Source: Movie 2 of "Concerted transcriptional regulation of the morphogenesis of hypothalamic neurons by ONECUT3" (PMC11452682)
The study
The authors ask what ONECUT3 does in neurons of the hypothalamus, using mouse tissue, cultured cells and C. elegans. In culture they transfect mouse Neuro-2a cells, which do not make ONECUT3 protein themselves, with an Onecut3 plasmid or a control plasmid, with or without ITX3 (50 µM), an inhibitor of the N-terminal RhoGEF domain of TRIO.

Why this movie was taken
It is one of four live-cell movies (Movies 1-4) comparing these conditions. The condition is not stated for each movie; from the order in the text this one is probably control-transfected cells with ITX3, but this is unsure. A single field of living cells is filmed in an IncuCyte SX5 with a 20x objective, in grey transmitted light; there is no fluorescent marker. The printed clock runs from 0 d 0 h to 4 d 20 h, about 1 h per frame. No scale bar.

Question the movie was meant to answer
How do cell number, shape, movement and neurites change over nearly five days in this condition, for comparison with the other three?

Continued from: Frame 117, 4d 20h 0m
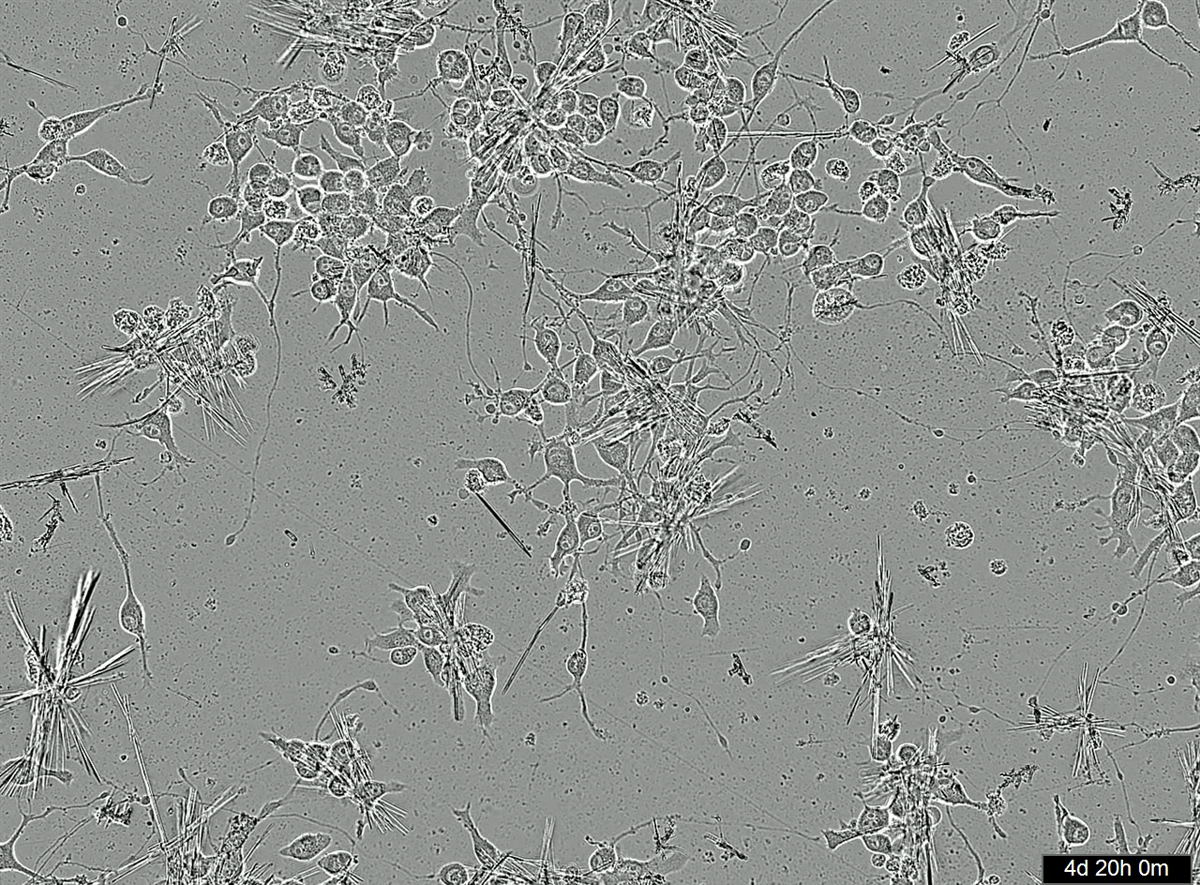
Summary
Neuro-2a cells are cycling neuroblastoma cells that round up to divide, respread with actin and extend neurites stabilised by microtubules and adhesion; TRIO, through RhoG and Rac1, is known to feed the actin part (PMC3253119). Roughly a hundred cells, single or in small groups and mostly short-spiked, attached and kept dividing, so by 1 d 22 h they formed cohesive islands, some linked; the upper-left island grew from about 20 cells at 15 h to about 50 at 1 d 21 h. Many cells rounded and divided within an hour or two, neurite-bearing cells withdrawing processes to do so, but two stayed round for six to seven hours first, and one of these divided unequally.

Outgrowth was sparse and mostly transient at first, lasted longer from about 1 d 6 h to 1 d 21 h, and surged between 2 d 14 h and 2 d 19 h. By 3 d 10 h to 3 d 18 h, long beaded neurites crossed bare substrate between clusters. From about day 3, granular and ballooned cells accumulated, probably dying, and the longest bridge let go near 4 d 0 h. Growth nevertheless continued to 4 d 20 h. Needle sheaves, probably precipitated ITX3, appeared within hours and came to cover many cells by growing, settling and being pulled in.

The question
The movie answers it partly. Cell number rises clearly (0 d 0 h against 1 d 22 h and 2 d 19 h), then net growth is hard to judge because of death, needles and field shifts. Cells change from isolated, mixed shapes to packed islands whose edge cells are spindle-shaped or multipolar. Most stay in groups, while a few migrate away or along a process (0 d 13 h, 2 d 10 h, 4 d 20 h). Neurites go from short spikes to long, branched, connected processes (2 d 19 h, 3 d 22 h), and some are lost late.

The other movies narrow the condition. Needles form only here and in Movie 4, so both are probably the ITX3 cultures; that this is the control-plasmid one rests on order alone. Needle-free Movie 1 grows much denser: covered area rises about 3.3-fold by 1 d 22 h, against about 2.5-fold here with needles included, though its start was denser and needle-free Movie 3 also rises about 2.5-fold. Movie 3 already has many neurites several cell bodies long at 1 d 22 h, when most cells here bear short spikes. This fits the authors' description that ONECUT3 raises outgrowth and ITX3 reduces the response. One field per condition cannot give the size of an ITX3 effect in control cells, and crystals make the dissolved dose uncertain. Granular cells are also abundant in Movie 1 by 3 d 18 h, so late death does not require the drug; crowding or nutrient loss could cause it.

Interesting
1. Neurites surged late, after more than two days, later than in Movie 3. Crowding, depleted serum, falling free inhibitor or a TRIO-independent Rac activator could cause this. I am confident of the surge and unsure of the cause. Refreshing medium and drug daily, measuring dissolved ITX3 and Rac-GTP, and including a vehicle control would separate these.

2. Swellings on the long bridge merged, separated and moved while its tip advanced, and weak stretches appeared in the shaft a few hours after it let go. They may be mobile cargo first and degeneration afterwards. I am moderately sure they moved, less sure of their contents. Labelled mitochondria, lysosomes and tubulin, filmed every few seconds, would test this.

3. Cell bodies appeared to travel along their own processes: beneath the central island one moved about two cell diameters between 4 d 14 h and 4 d 20 h, and probably another at top right by 4 d 12 h. This resembles the soma translocation of migrating neurons, and it persists in the probable presence of ITX3. I am moderately sure, since hourly frames could confuse neighbours. Sparse nuclear and membrane labels, with blebbistatin or nocodazole, would test the actomyosin and microtubule contributions.

